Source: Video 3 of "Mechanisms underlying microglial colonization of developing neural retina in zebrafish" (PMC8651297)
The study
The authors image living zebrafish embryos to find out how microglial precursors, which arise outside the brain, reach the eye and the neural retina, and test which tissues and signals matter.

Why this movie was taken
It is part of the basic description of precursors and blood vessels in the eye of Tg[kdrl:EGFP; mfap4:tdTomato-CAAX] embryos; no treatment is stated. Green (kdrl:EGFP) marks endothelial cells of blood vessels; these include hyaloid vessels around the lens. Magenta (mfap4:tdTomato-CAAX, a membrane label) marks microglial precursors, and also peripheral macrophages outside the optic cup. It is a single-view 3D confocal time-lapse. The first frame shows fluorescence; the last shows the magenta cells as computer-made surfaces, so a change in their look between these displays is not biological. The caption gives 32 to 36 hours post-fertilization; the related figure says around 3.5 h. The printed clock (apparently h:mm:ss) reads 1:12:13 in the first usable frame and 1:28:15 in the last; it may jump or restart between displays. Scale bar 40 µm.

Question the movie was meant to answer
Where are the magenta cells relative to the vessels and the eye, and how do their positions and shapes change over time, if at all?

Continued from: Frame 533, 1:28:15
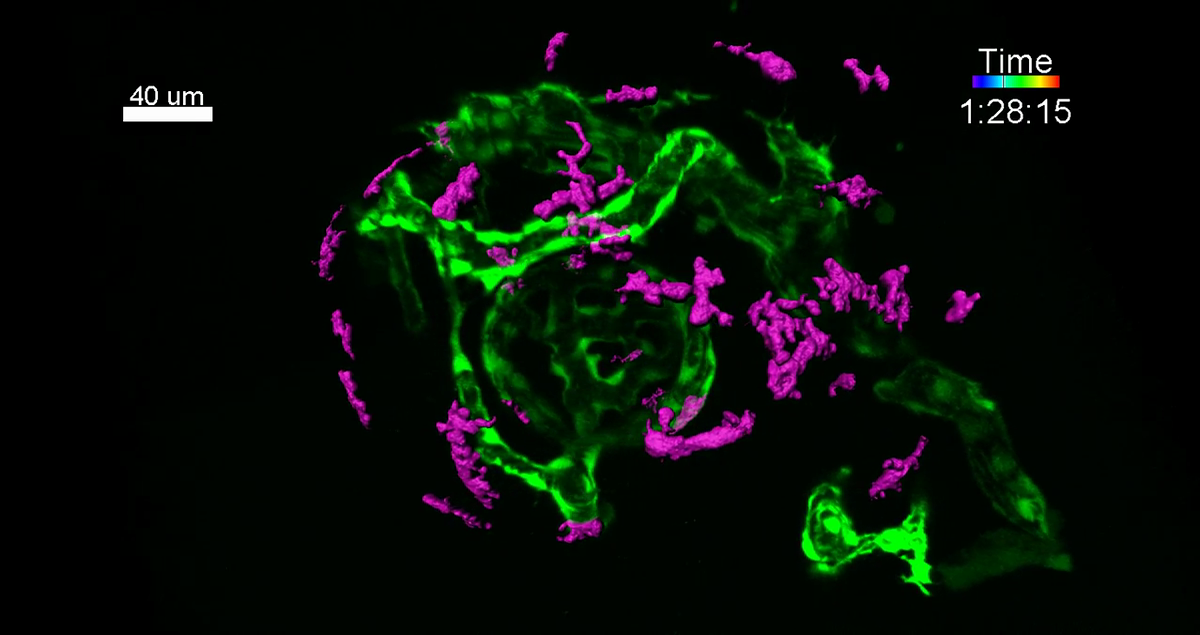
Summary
Macrophage-lineage precursors crawl individually around and over a vascular bed that is already largely built. At 1:12 the kdrl-positive endothelium forms a hyaloid basket around the lens and brighter vessels on the eye's outer face, both running to a ventral stalk, probably at the choroid fissure. Between 1:12 and 4:08, in 22 views about eight minutes apart, most vessels keep their layout while precursors branch, elongate, compact and relocate, some by about 35 µm in 25 minutes. Movement goes both toward and away from the lens. The stalk is visited repeatedly: its base cell slides aside by 1:37, other cells lie against it at about 1:45, 2:08 and 2:32, its base is reoccupied by 2:48, and a cell lies across it from 3:53.

The clock then restarts with cells shown as surfaces. These replay the views of 1:12 and 1:21, so they add depth but no new events. At 1:28:15 the clock stops and the eye turns through a full circle with cell shapes unchanged; only the last two frames step on to the next view, already seen at 1:30 in fluorescence. The turn separates a layer of large, flattened cells on the outer eye surface from smaller cells near the hyaloid network, and shows that many apparent vessel contacts were overlap.

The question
The movie answers this partly. Precursors clearly change position and shape from 1:12 to 4:08. Their paths are uncertain because the images refresh only about every eight minutes, so cell identities can be confused.

The turning views show where cells lie at one moment. About five small cells lie within roughly 5 µm of hyaloid endothelium at their nearest point. The stalk-end cell and a few dorsal cells lie against the outer vessels, and the large ventral cell lies beside one. Many larger cells lie on the outer eye surface, 30–60 µm from the nearest labelled vessel, and are probably peripheral macrophages. Contact is unproven, and with the retina unlabelled, so is retinal entry. Without treatment, the movie cannot show whether vessels guide cells, although a companion movie at 30 hours shows a precursor moving along an ocular vessel.

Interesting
1. Precursors repeatedly occupy and leave the stalk, and some arrive from the side rather than moving steadily inward. This could mean the probable choroid fissure is a two-way checkpoint rather than a one-way entrance. Changing occupancy is fairly certain, but return by the same cell is not. Photoconverting single precursors and imaging every minute, with the fissure labelled, would test it.

2. A dorsal endothelial sprout, present at 1:12 with a macrophage overlying it, puts out a thin bridge to a second plexus between about 1:45 and 2:08 and is thicker by 2:48. It is probably anastomosis, perhaps macrophage-assisted. I am moderately confident in the bridge and have little evidence for assistance. Faster imaging with a junction or lumen marker, then macrophage depletion, would test both.

3. Cells that look slender in an arc around the eye turn out to be broad and lobed when seen face-on: many are about 25–60 µm long but only 5–10 µm thick. Their slenderness is therefore mostly an edge-on view of cells flattened against the eye, not a distinct shape class. Confinement between the eye and overlying tissue could flatten them; that cause is a guess. Labelling the eye boundary and basement membrane, and following cells as they leave this surface, would test it.

